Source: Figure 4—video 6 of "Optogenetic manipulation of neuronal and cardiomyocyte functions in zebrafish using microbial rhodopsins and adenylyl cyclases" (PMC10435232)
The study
The authors express light-sensitive proteins from microbes in chosen cells of living zebrafish larvae, including heart muscle cells, shine light on those cells and record what the animal or its heart does.

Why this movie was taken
It is one of a set in which different light-gated ion channels are tested in the heart. This larva (4 days old, lacking melanophores) carries Tg(myl7:GAL4FF);Tg(UAS-hsp70l:ChrimsonR-tdTomato, myl7:mCherry), so heart muscle cells make ChrimsonR, a cation channel opened by light, fused to the red fluorescent protein tdTomato. It was briefly anaesthetised, embedded in agarose and left 20 min to recover. The heart area was lit with 520 nm light for 100 ms; a green circle marks when the light is on. The picture is a single greyscale view from an infrared camera (recorded at 67 frames per second), so brightness does not report tdTomato or mCherry. The printed clock runs from −2 s to 5 s; zero is presumably the light stimulus. No scale bar is visible.

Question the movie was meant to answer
Does the light pulse change the heartbeat of this larva and, if so, how, when and for how long?

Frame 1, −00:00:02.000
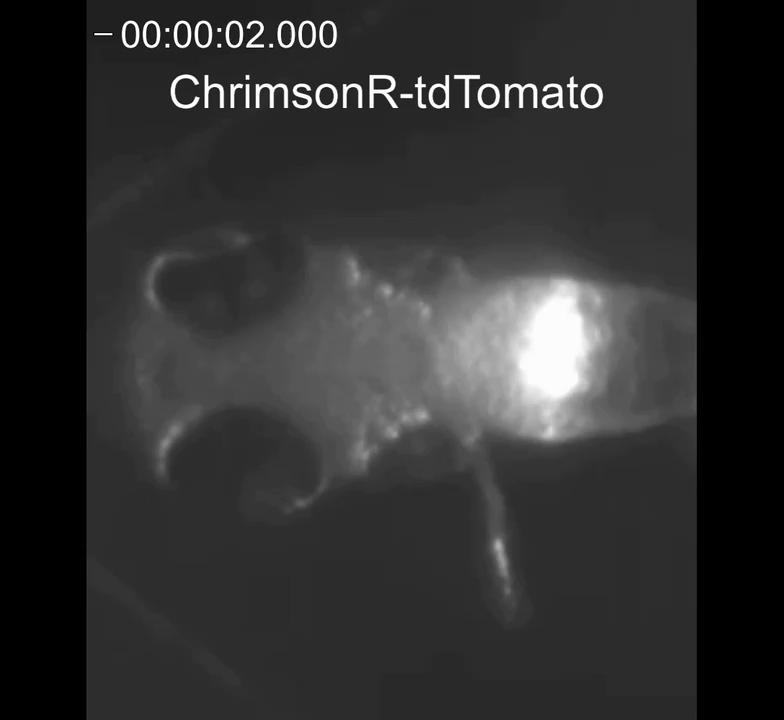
The system is the heart of a living 4-day-old zebrafish larva, lying under the throat between the head and the yolk. In a zebrafish heart at this age, pacemaker cells at the venous inflow depolarise spontaneously, and the impulse spreads through gap junctions across the atrium, pauses at the atrioventricular canal and then excites the ventricle. Each action potential admits calcium, so the chambers contract in sequence, usually two to three times a second.

Here the myocardial cells also carry ChrimsonR. Light should open it and let cations in, depolarising the cells. That could trigger an extra beat, or hold sodium and calcium channels inactivated and halt beating; the 100 ms pulse tests which, and how quickly rhythm returns.

The larva is now in its unstimulated baseline, with no light marker 2 s before time zero. Its pigmented eyes flank the head, reflective cells (probably iridophores) rim the eyes and line the gill region, and the strongly scattering trunk probably contains yolk and swim bladder. One pectoral fin stands out from the body, a skeletal-muscle appendage whose movement must not be mistaken for heartbeat. The chambers are not clearly resolved, and one still frame cannot show whether they are beating, so rhythm must be read from later frames.

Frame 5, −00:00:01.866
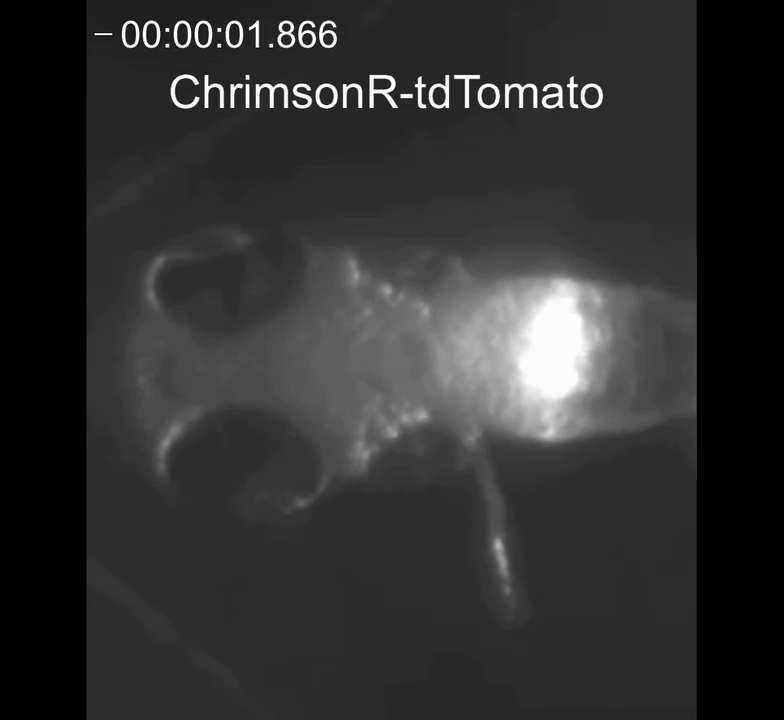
The larva is still in its unstimulated baseline, and no clear heartbeat can be read over these 134 ms. The throat tissue between the two rows of gill-region reflective cells, where the heart should lie, shifts only faintly in tone, with no chamber wall that can be followed inward or outward. Blood filling or wall movement could cause such a shift, but it is too close to frame-to-frame flicker to call a contraction.

This does not mean the heart is stopped. At the two to three beats a second typical of this age, one cycle lasts roughly 330–500 ms, so the interval covers less than half a beat and could fall largely in relaxation.

The extended pectoral fin, eyes and trunk hold their positions, so the larva's skeletal muscle is quiet. That stillness is useful: later rhythmic motion confined to the throat would be easier to attribute to the myocardium than to body movement.

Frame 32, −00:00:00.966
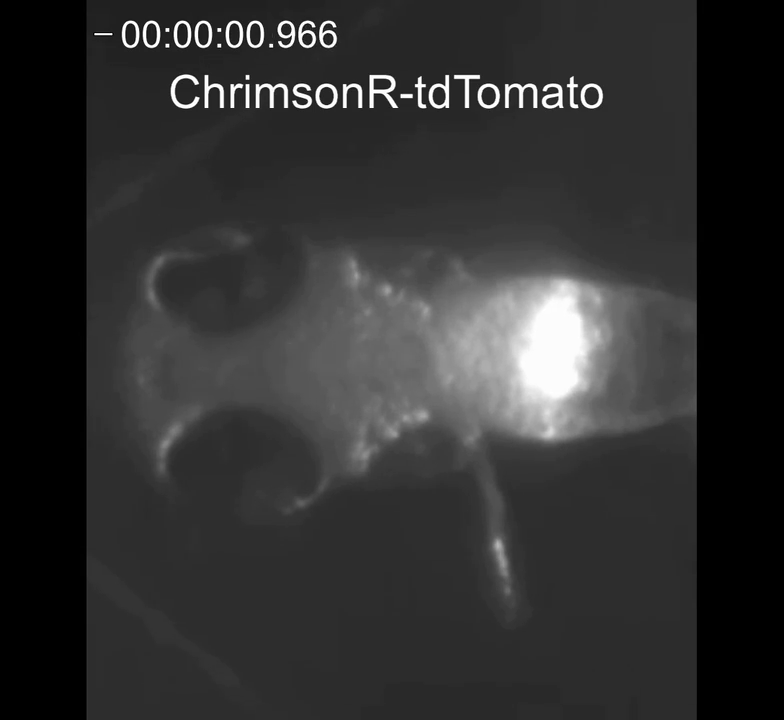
The heart is beating under its own pacemaker during this baseline, with no light marker and ChrimsonR presumably closed. In the midline between the gill-region cells and the yolk, the front of the heart area and a crescent against the yolk brighten together while the tissue between them darkens, and then the contrast reverses. This happens near −1.80, −1.50 and −1.22 s, and a fourth beat is building at the end, so one cycle takes about 0.29 s, or 3.4 beats a second.

Blood and moving muscle scatter infrared light differently, so chambers filling and emptying in turn would give this exchange. The crescent probably belongs to the atrium or inflow, which lies on the yolk side, and the front to the ventricle or outflow, but no wall is resolved well enough to be sure. The change is faint, only a few percent in brightness.

The fin, eyes and yolk stay in place, so the rhythm is cardiac and not body movement. A rate at the brisk end for this age also argues against lingering depression by the anaesthetic.

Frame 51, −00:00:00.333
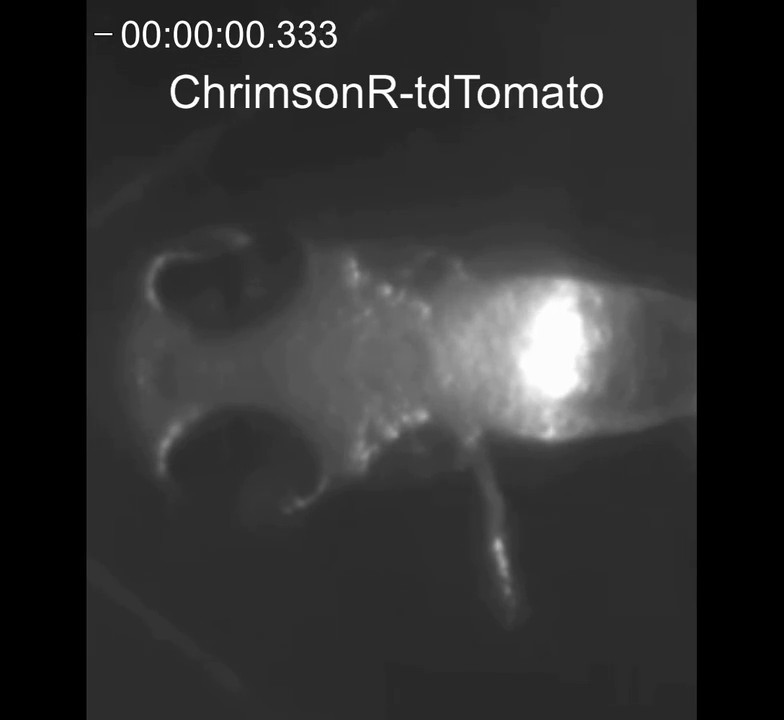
The unstimulated heart keeps a regular rhythm, beating near −0.90, −0.63 and −0.35 s, again about 0.29 s apart. At each beat the front of the heart area and the crescent against the yolk brighten together, and between beats the crescent darkens while the tissue in the middle of the heart area brightens. The repeat is now regular enough to predict the next beat near −0.06 s, which makes it possible to recognise a beat that comes early or not at all.

The infrared viewing light should barely affect the experiment: ChrimsonR is known to absorb mainly orange-red light and very little in the infrared. The steady rate fits that, since the myocardium is following its own pacemaker.

The fin, eyes and yolk keep their positions, so neither swimming muscle nor fin muscle has become active ahead of the pulse.

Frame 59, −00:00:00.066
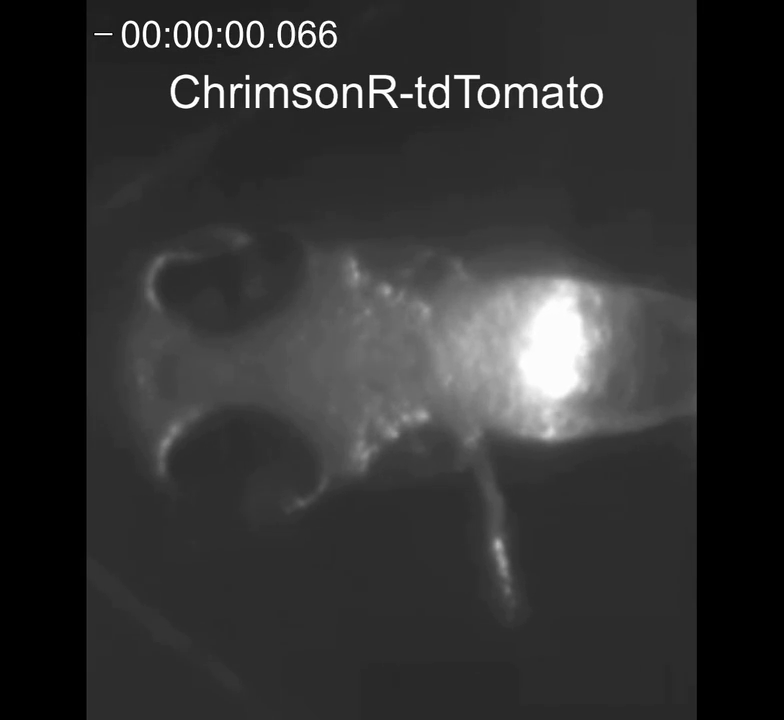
The heart completes nearly one full cycle with the light still off. The bright crescent against the yolk left by the previous beat gives way to a dark crescent by about −0.20 s while the middle of the heart area brightens. By −0.07 s the front of the heart area and the crescent have brightened again and the middle has darkened, which is the next beat, on time. The mottled look of the midline area at the end is that beat and not a loss of detail.

Phase matters for what comes next. In hearts generally, a depolarising current can trigger an early beat in myocardium that has recovered, but not during the refractory period just after an action potential. Because this beat comes less than 0.1 s before time zero, the light will probably find much of the myocardium still within or just past an action potential.

The fin, eyes and yolk stay essentially still, so any clear body movement after the light would be a new event.

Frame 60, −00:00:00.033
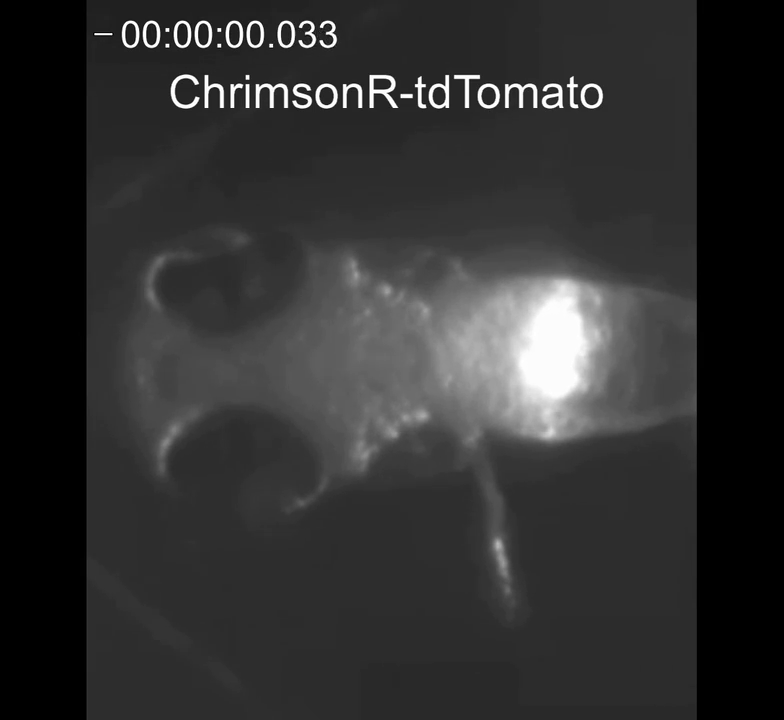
The heart is at the peak of a beat and just starting to leave it, still unstimulated. The crescent against the yolk stays bright while the front of the heart area, which flashes only briefly at each beat, has already begun to dim. At about 0.29 s per cycle, 33 ms is roughly a ninth of a heartbeat, so only this small step is expected.

The pulse is about to arrive just after a contraction and not midway through filling. If the pacemaker were left alone, the next beat would be due near 0.24 s. An early beat, a late one or an absent one can therefore be judged against a known rhythm.

The fin, eyes and yolk keep their positions, so skeletal muscle is still quiet.

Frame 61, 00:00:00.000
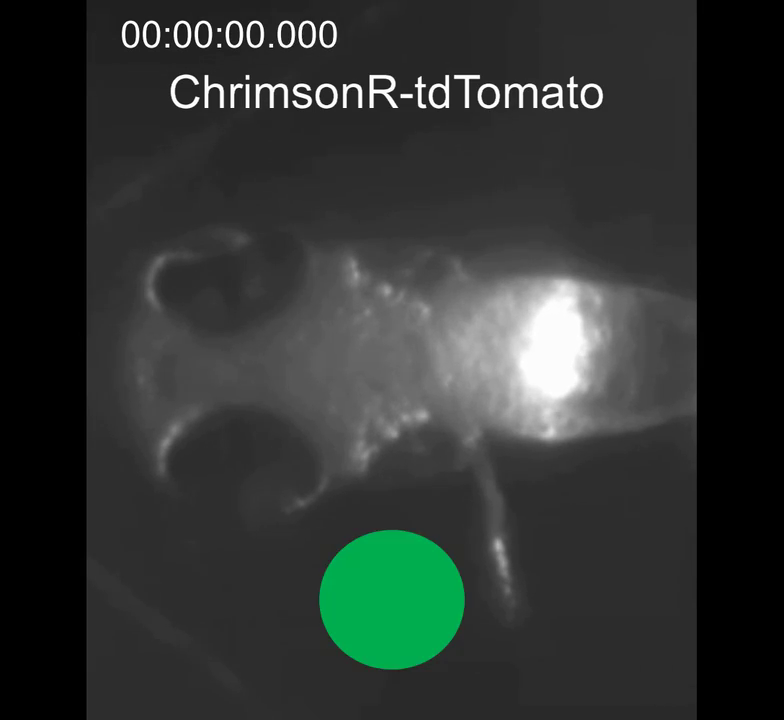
The heart has just entered its 520 nm pulse as its latest beat fades: the light marker first appears at clock zero, confirming that zero is light onset. The marker lies beside the larva and shows timing only; the light itself was aimed at the heart. ChrimsonR absorbs best near 590 nm but is known to respond to 520 nm light as well, and it opens within milliseconds. Cations are therefore probably starting to enter the myocardial cells and depolarise them.

The front of the heart area has lost its brief flash and the crescent against the yolk has begun to dim, which continues the beat that peaked near −0.05 s and is not yet a response to light. The myocardium has only just fired, so much of it may still be refractory. The added current may then prolong depolarisation more readily than it triggers a new beat.

The fin and eyes also stay still. Later body movement could be a visual or startle response to the flash, so it should be judged separately from the heart.

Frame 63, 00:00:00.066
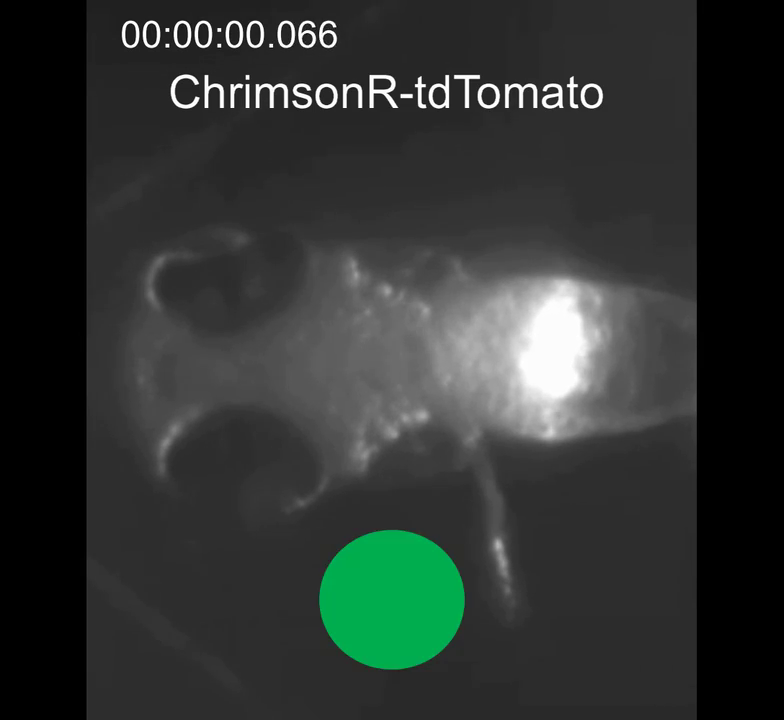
The heart is two-thirds of the way through its light pulse and is still coming down from the beat that preceded it. The crescent against the yolk keeps darkening and the middle of the heart area brightens, the same order that follows every beat before the light. ChrimsonR current has probably reached a sustained level by now, holding the myocardial cells depolarised.

No early beat has been triggered: the front of the heart area does not flash again. That fits muscle still refractory from the beat just before the pulse. Nor does it show arrest, because at the baseline rate the next beat is not due until about 0.24 s. Whether the wall is held partly contracted by the current cannot be told, since chamber size is not resolved.

The fin and eyes stay still, but light-evoked behaviour in larval zebrafish often takes a few hundred milliseconds, so a later body response remains possible.

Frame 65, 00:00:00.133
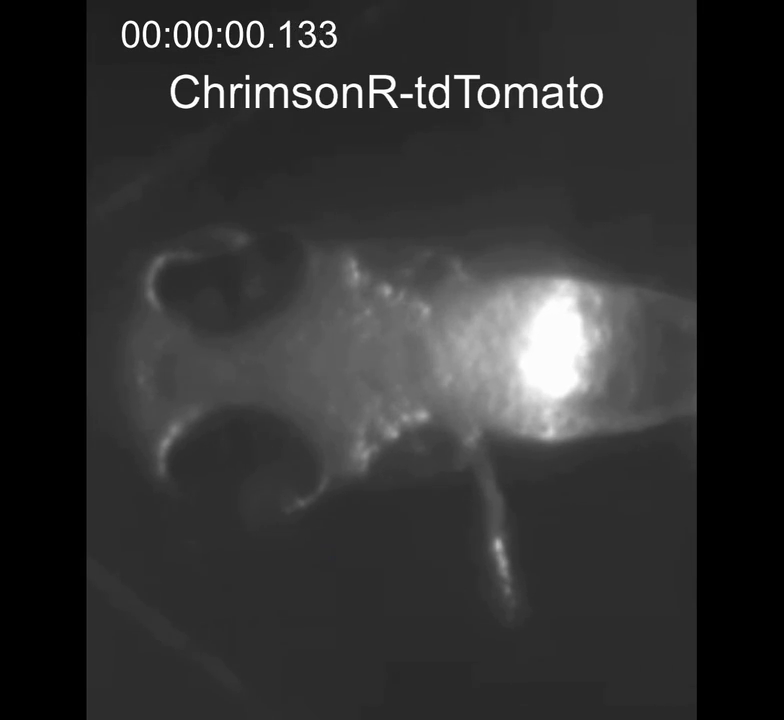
The heart has just left its light pulse without an extra beat: the marker is still present at 0.100 s and gone at 0.133 s, matching the stated 100 ms. Without light, ChrimsonR should close quickly. In cultured cells its current decays with a time constant of about 12 ms (PMC5931537), so most channels have probably shut within about 30 ms of light-off. Any effect that lasts much longer would then have to come from the myocardium's own state, such as sodium and calcium channels still recovering from inactivation, calcium still being cleared, or a pacemaker whose timing has been reset.

The crescent against the yolk is now dark and the middle of the heart area is bright, the between-beats state also seen about halfway through each baseline cycle. The heart has therefore passed through the pulse in roughly its usual order so far. The next beat is due near 0.24 s, so a missed one cannot yet be recognised.

The fin and eyes stay still, so the flash has not yet evoked body movement.

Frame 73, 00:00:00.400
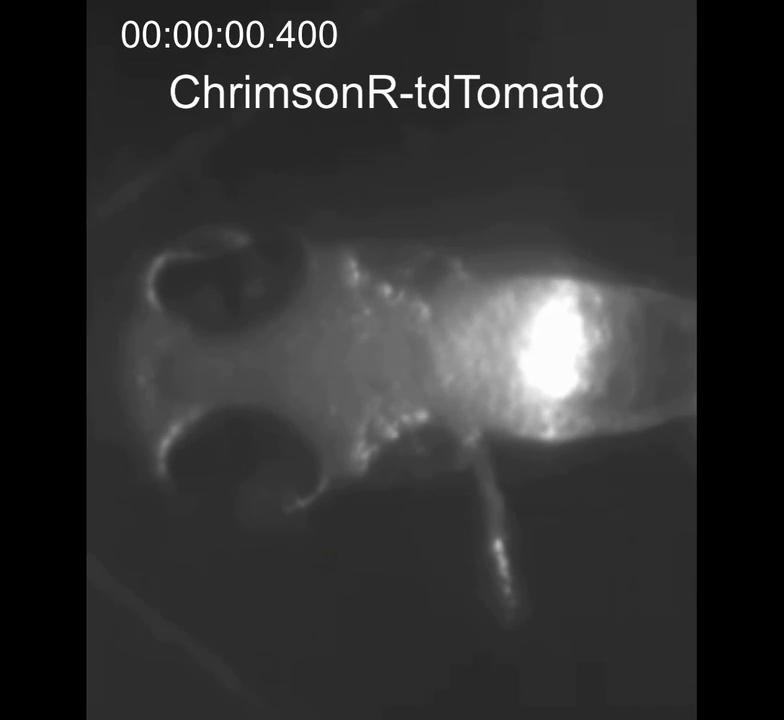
The heart misses a beat. One was due near 0.24 s, but the front of the heart area does not flash and the crescent against the yolk does not brighten as it did at every baseline beat. At 0.20–0.23 s the dark crescent spreads into the middle of the heart area, a step that normally comes just before a beat, but the cycle goes no further. From 0.27 s the middle stays bright and the heart area changes little. By 0.40 s about 0.45 s has passed since the last beat, more than one and a half cycles.

ChrimsonR should be almost fully closed by now, so the pause is probably carried by the myocardium itself. Depolarisation added just after a beat could have left sodium and calcium channels inactivated or muscle refractory when the next pacemaker impulse arrived. The incomplete step might be an atrial contraction that the ventricle did not follow, but this is a guess, as the chambers are not resolved. In other work, 5 s of light on ChrimsonR made the larval heart contract (PMC10435233); whether this brief pulse did so cannot be seen.

The fin, eyes and yolk hold their positions, so there is still no body response.

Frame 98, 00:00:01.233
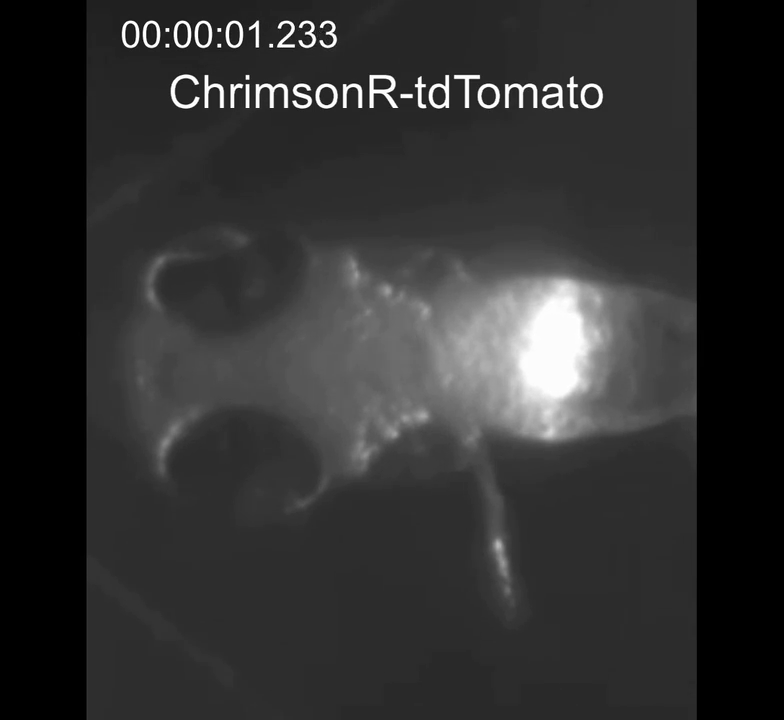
The heart starts beating again. It stays in its paused, between-beats state until about 0.50 s; then at 0.53–0.57 s the front of the heart area and the crescent against the yolk flash together as in a baseline beat. Beats follow near 0.88 and 1.18 s, so the usual spacing of about 0.3 s returns at once. The gap from the last beat before the light to this one is about 0.63 s, a little over two baseline cycles, so in effect a single beat was lost.

Return close to the beat expected after the missing one suggests that the pacemaker kept roughly its own time, or was only slightly delayed, while the myocardium failed to respond once. A pacemaker reset that happened to restart at this moment cannot be excluded from one trial. The first beat back gives the strongest crescent change of the movie so far, which might reflect extra filling during the pause.

The fin, eyes and yolk remain in place, so no visible body response has followed the flash. A fast startle is now unlikely, though the agarose could suppress movement.

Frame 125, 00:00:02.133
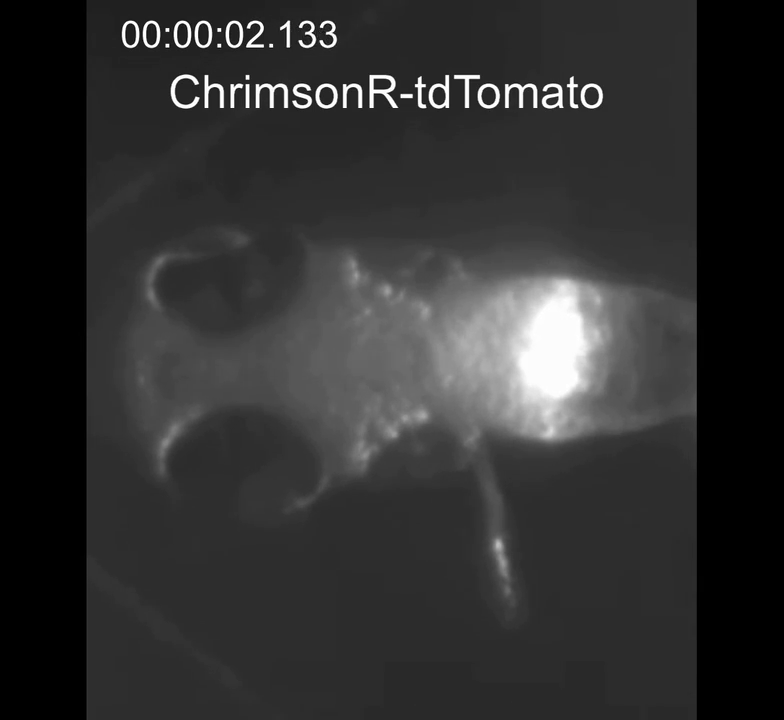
The heart has settled back into regular beating, with beats near 1.46, 1.77 and 2.05 s. The spacing of about 0.3 s matches the baseline, and each beat repeats the baseline pattern: the front of the heart area and the crescent against the yolk brighten together, then the crescent darkens as the middle brightens. The pulse therefore has not left a visible slowing, nor a run of extra beats.

Channels should long since be closed and the muscle recovered, so the pacemaker is again driving each contraction. A lasting disturbance of calcium handling or of conduction might have shown as dropped or alternating beats, and none appears.

No swelling appears between the gill-region cells and the yolk, as expected if only one beat was lost. The fin, eyes and yolk keep their positions, so skeletal muscle remains quiet and no delayed swimming response has appeared.

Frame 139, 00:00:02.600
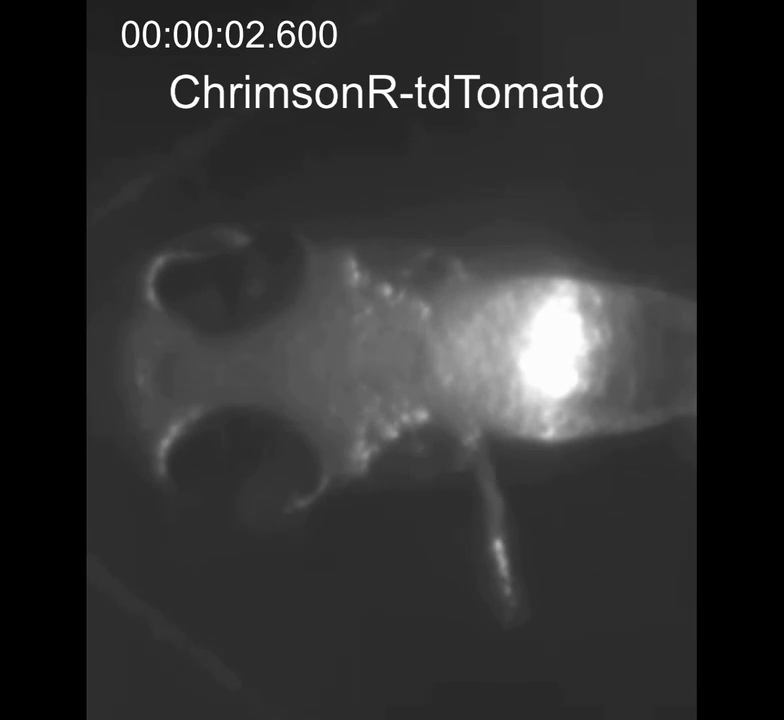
The heart continues its regular rhythm 2.5 s past light-off, with one beat near 2.37 s and the next already starting at 2.60 s as the crescent against the yolk brightens and the middle of the heart area darkens. The spacing stays near 0.3 s, so the recovered rate is holding.

The fin, eyes and yolk also hold their positions. That calm would say little about circulation by itself, because fish embryos are known to survive several days without circulation (PMC7554775). The loss of a single beat would therefore not be expected to disturb the rest of the body, and the evidence for both the pause and the recovery comes from the heart itself.

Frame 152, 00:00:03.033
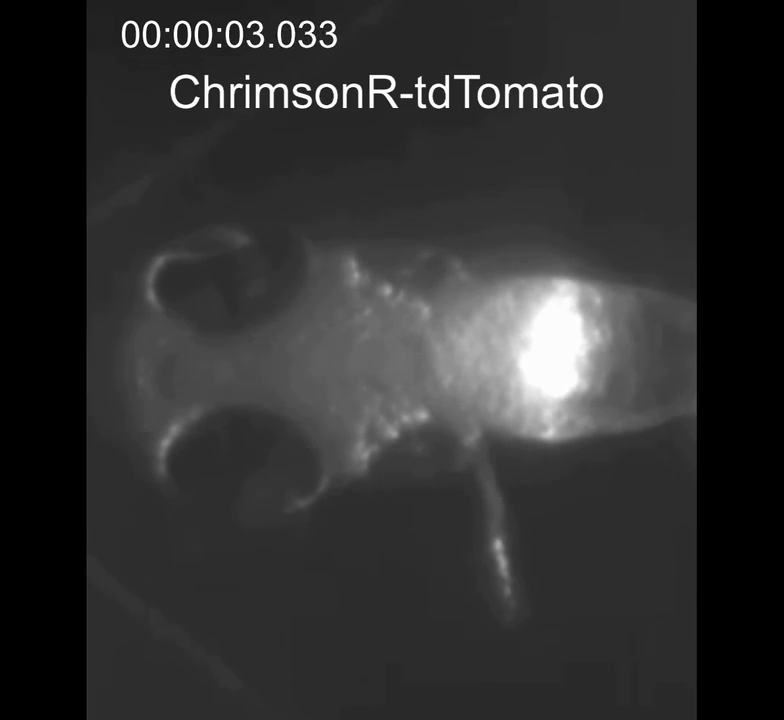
The heart beats near 2.63 and 2.95 s, keeping its spacing of about 0.3 s almost 3 s after light-off. At the second beat the front of the heart area flashes clearly while the crescent against the yolk brightens, and by 3.03 s the crescent is dimming again. The contraction sequence is the same as before the pulse, which suggests that conduction through the heart has fully recovered from the missed beat.

A strong beat can also tug on neighbouring tissue, but the front border of the yolk and the gill-region cells stay in place. Each contraction therefore appears as a faint tone change confined to the heart area. The fin and eyes are still, so skeletal muscle remains quiet.

